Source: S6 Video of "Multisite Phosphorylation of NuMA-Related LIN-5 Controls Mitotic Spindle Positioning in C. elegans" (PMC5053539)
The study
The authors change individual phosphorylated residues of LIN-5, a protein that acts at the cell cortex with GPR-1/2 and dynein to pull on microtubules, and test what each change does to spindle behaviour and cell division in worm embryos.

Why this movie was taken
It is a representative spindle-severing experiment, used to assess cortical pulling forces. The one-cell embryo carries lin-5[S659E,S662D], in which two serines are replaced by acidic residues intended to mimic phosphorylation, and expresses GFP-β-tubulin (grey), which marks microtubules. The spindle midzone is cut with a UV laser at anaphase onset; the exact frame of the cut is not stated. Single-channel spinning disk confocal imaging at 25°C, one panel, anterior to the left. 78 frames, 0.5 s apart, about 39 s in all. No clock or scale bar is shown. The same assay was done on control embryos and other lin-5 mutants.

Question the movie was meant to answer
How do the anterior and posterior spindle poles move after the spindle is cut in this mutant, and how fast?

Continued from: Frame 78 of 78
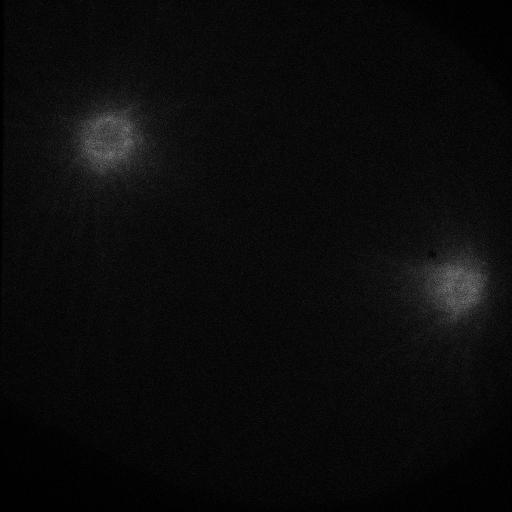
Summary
The one-cell embryo's spindle links two centrosomes whose astral microtubules reach toward the cortex. From other work, dynein anchored there through Gα, GPR-1/2 and LIN-5 pulls them outward while the midzone resists. For the first 23 s the linked spindle lengthened by about 11–14%. Its posterior pole swung to one side and then partly back, with tilt rising from about 18° to 26° and easing to 23° by 23.5 s. Three large joint jumps in the first 5 s were image displacement; after that the cell outline stayed still, so later movements are real. Imaging light dimmed at 23.5 s and was lost at 24–25 s, when a faint stripe of light crossed the cell through the spindle's middle, most likely the UV laser at work. At 25.5 s both asters had survived, already 11% further apart, with a bleached band of cytoplasm between them. From 26 to 29 s the poles separated by about 29%, the posterior one moving faster. From 29 to 33 s they separated by another 18%, as the posterior pole slowed and the anterior one kept its pace. By 33–38.5 s separation had plateaued, probably because opposing pulls and resistance near the cortex balanced. No bundles reconnected the halves.

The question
Partly. Both poles recoil toward opposite ends of the cell. In frames 53–59 their separation grows by about 10% of its starting value per second, with the posterior pole about 1.3 times faster, or 1.7 times if the hidden first moments are included (frames 47–59). Pulling remains strong and posterior-biased in this mutant embryo. In frames 59–67 the anterior pole travels slightly further, and by frame 78 both have covered similar distances, so early speed is the useful measure. Frames 49–51 hide the first moments: separation is 11% larger in frame 52 than in frame 48, the posterior pole having moved about three times as far. Measured the same way, the study's control film separates at about 10% per second with a posterior excess of about 1.4, and its lin-5[S659A,S662A] film at about 7% per second. The acidic residues therefore cause no obvious loss of pull, but these are single embryos without a scale, so a modest change or an absolute speed cannot be given.

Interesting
1. Both asters veer to the same side of the cell as they recoil, by equal amounts (frames 52–67), so the line joining them keeps its direction at about 21°. A stronger pull from one side of the cortex, or cell shape, could do this. In the control film the line turns by about 10° instead. The paths are clear; the cause is uncertain. Map cortical LIN-5 and dynein alongside pole tracks in many embryos.

2. Before the cut, the posterior pole swings sideways by roughly an eighth of the spindle's length over about 8–9 s, then returns part of the way (frames 20–48). This resembles the start of normal anaphase rocking, and the control's posterior pole also shifts sideways before its cut. Moderate confidence in the movement, low in its meaning, because no full cycle was recorded. Track uncut mutant and control spindles from metaphase.

3. The UV light bleaches a band of cytoplasmic GFP-tubulin across the whole cell, and the band's deficit falls from about 40% to 16% of the surrounding level over about 12 s (frames 53–78). Soluble tubulin is therefore mobile on this time scale, and darkness between the stubs is weak evidence of severing by itself. The control film shows the same band. Moderate confidence, since astral fibres also cross it. Bleach the cytoplasm away from the spindle to measure mobility directly.

